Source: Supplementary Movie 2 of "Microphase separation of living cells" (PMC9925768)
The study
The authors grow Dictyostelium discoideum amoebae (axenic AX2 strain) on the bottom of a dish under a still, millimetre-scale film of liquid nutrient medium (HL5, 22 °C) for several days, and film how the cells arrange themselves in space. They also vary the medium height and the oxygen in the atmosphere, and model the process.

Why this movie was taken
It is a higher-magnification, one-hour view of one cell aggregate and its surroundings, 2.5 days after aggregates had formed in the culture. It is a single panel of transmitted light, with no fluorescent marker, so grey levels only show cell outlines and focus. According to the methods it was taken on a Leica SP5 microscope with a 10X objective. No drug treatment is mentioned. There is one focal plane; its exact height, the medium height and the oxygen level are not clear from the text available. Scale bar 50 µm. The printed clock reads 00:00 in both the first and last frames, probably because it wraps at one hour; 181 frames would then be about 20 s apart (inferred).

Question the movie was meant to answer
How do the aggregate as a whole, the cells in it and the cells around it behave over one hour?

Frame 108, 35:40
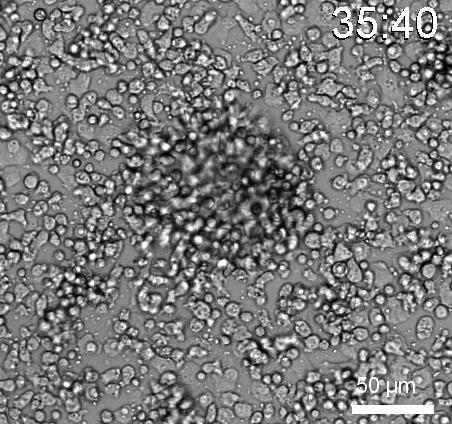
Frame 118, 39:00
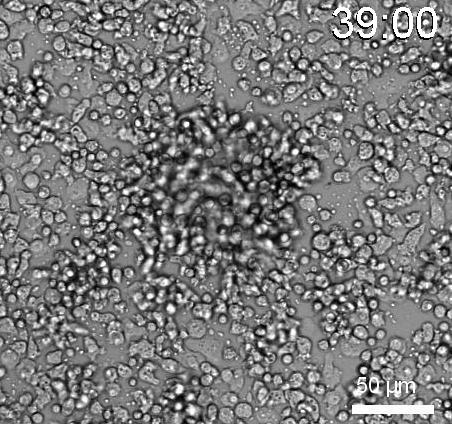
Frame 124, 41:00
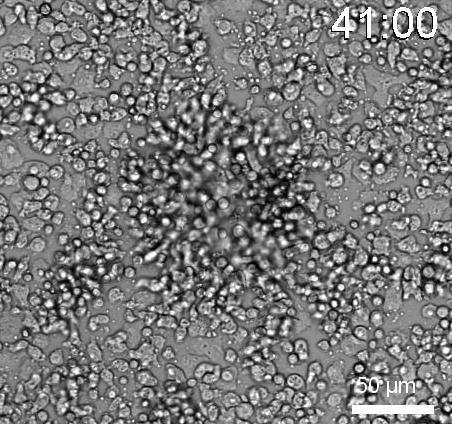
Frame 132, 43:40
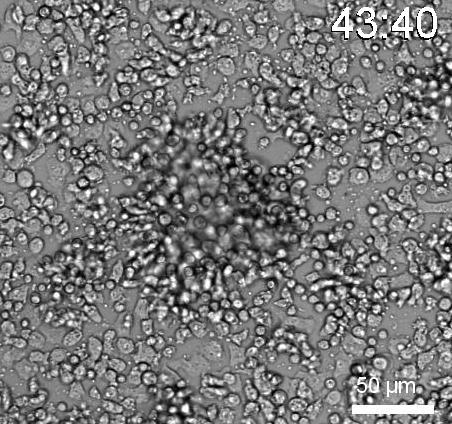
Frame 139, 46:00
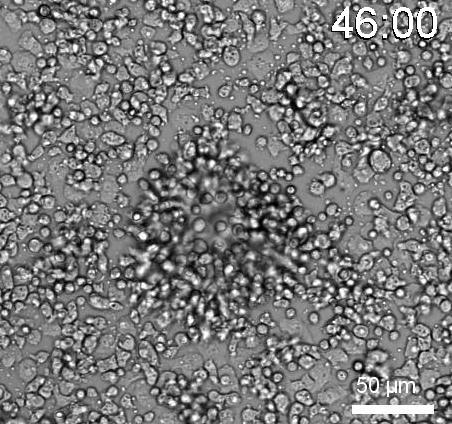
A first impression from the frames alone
Repeated transient radial order in an aggregate kept in growth medium. Seen: elongated cells form radial rows around much of the mound at about 34:20-35:00, 36:40-38:20, 40:40-41:00, 48:00-48:40 and 50:00-50:40, and lose them within a minute or two, while the mound stays much the same size. Near-simultaneous order over about 100 µm is not predicted by random crawling alone. Established knowledge: starving cells elongate during cAMP signalling, but these cells are in nutrient medium. Inference: possible causes are a local chemical pulse, an oxygen or waste gradient that fluctuates with stacking, or mechanical alignment. Some order may appear only when tilted cells cross the focal plane.

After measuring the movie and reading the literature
Radial cell rim persists; synchronous pulses only weak
In one Dictyostelium clump kept in growth medium, image streaks at its edge pointed outward like spokes on average in 180 of 181 frames; patches of this pattern came and went within about a minute, and clump-wide synchrony was weak at most and confined to the later part of the movie.

Untested first: with one clump, one focal plane and no reporter, neither the cause of the pattern nor the share due to true cell elongation can be decided, and repetition in another clump over time could not be checked.

The first reader saw elongated cells form radial rows around a Dictyostelium clump and lose them within a minute or two, repeatedly and nearly in step. The rows are there, but repeated clump-wide events are mostly not borne out.

I measured how far bright and dark streaks point along the outward normal of the clump edge. Order is 0.086 at the rim, 0.006 in the interior and 0.0015 outside, and positive at the rim in 180 of 181 frames. It is weak: one synthetic image of random rods reached 0.077, and a wrong-time mask still gave 0.021, so the case rests on consistency across frames. The reader's windows are real high points (0.129 against 0.086 between them), but similar peaks occur elsewhere and the highest frame is not exceptional for independent sectors (p = 0.24).

Fluctuations are fast: rim order correlates at 0.23 after a minute, about the same as the measure for cells outside, which have no radial order (0.25). No period was found.

Over the hour, neighbouring sectors correlate at 0.10, while distant and opposite sectors do not. At most 6 of 12 sectors were high together, in one frame. Speaking the other way, variance ratios exceed independence, and frames 97-155 show a shared component of 0.052 to 0.085 among distant sectors. Corrected for choosing the window, it is significant at the coarser scale (p = 0.0075) but not the finer (p = 0.14; variance ratios 0.0025 and 0.01). Global sharpness, darkness and contrast do not explain it, but it shrinks without six frames. Small synchronous pulses (0.05) would usually be missed. Direction of spread remained unproven.

The simplest account, partly inferred, is that rim cells of this clump on average point outward on its sloping side, and patches become visible as cells crawl, tilt and reshape. The source's caption mentions apparent traction from the periphery, and Supplementary Fig. 3 shows the same fringe at 0 and 7 µm but little at 31 µm. Main Figs 2-5 were not opened.

Starving cells coordinate by cAMP waves every few minutes (PMC6478855); no such period appears here. What is left as new is a measurement in one clump and a weak late synchrony needing replication by volumetric imaging of sparsely labelled cells.

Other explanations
1. Weak whole-clump coordination, chemical or mechanical (about 0.13). For: late far-sector correlation; in that window order is higher when rim flow is less inward (r = 0.33, circular-shift p = 0.018). Against: little in early windows (far correlation -0.004 to 0.024); dropping the six strongest frames cuts 0.085 to 0.050 and dropping frames 127-136 cuts it to 0.044; whole-movie flow link 0.12, within-sector flow link about 0.05; flow estimate not validated.
2. Periodic cAMP signalling as in starving cells (about 0.03, part of rival 1). Published periods about 2.5-8 min, up to 15 min in slugs. Against: no period; no propagation that is robust to mask smoothing. Not excluded without a reporter.
3. Whole-frame focus jitter (about 0.05). For: background sharpness correlates 0.25 with order in the window. Against: -0.06 overall; regression leaves synchrony unchanged; outside ring has no shared fluctuation (variance ratio 0.61). Tilt of the clump's own cells is not tested by this.
4. Segmentation or shape change (about 0.09). For: first mask had holes and area jumps; wrong-time mask still gives 0.021; lags change with mask smoothing. Against: two direction definitions and two smoothings give similar mean order; eccentricity uncorrelated with order (-0.05).
5. Oxygen gradient sets the average outward direction: compatible with the source model, untested; overlaps with the favoured explanation.

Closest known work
PMC9925768 (source, opened in passages) is nearest: same kind of clump, peripheral traction stated, radial fringe visible. Left as new: a measurement of the rim order and its mostly independent fluctuations in one clump, and an unconfirmed weak late synchrony.
PMC8378850 (opened in passages): hypoxic Dictyostelium; cells behind the aerotactic ring elongated, ring cells round; no radial rim of a mound or pulses in passages read.
PMC6478855 (opened in passages): cAMP and optical-density waves in starving aggregates, mounds and slugs, periods about 2.5-8 min or longer; here growth medium, no period, no robust wave.
PMC3547869 (opened in passages): starved small groups synchronously change contact and clustering, with only subtle shape oscillation.
PMC6345914 (abstract only): oscillations fade in later multicellular stages.

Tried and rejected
Periodicity: none. Opposite-sector correlation over the whole movie: none. Inward spread: a lag of about one frame appeared with two broad bands; in finer bands 3 of 8 pairs were asymmetric (p = 0.036, 0.032, 0.006), falling to 1 of 8 (p = 0.04) with a smoother mask, and weak within sectors; rejected as unproven, not disproved. Global focus, brightness and eccentricity: do not explain the order. First segmentation had holes and unstable area; replaced by a time-smoothed mask, and area numbers are not used, so 'the mound stays the same size' was not verified. One script returned nothing and was rerun.

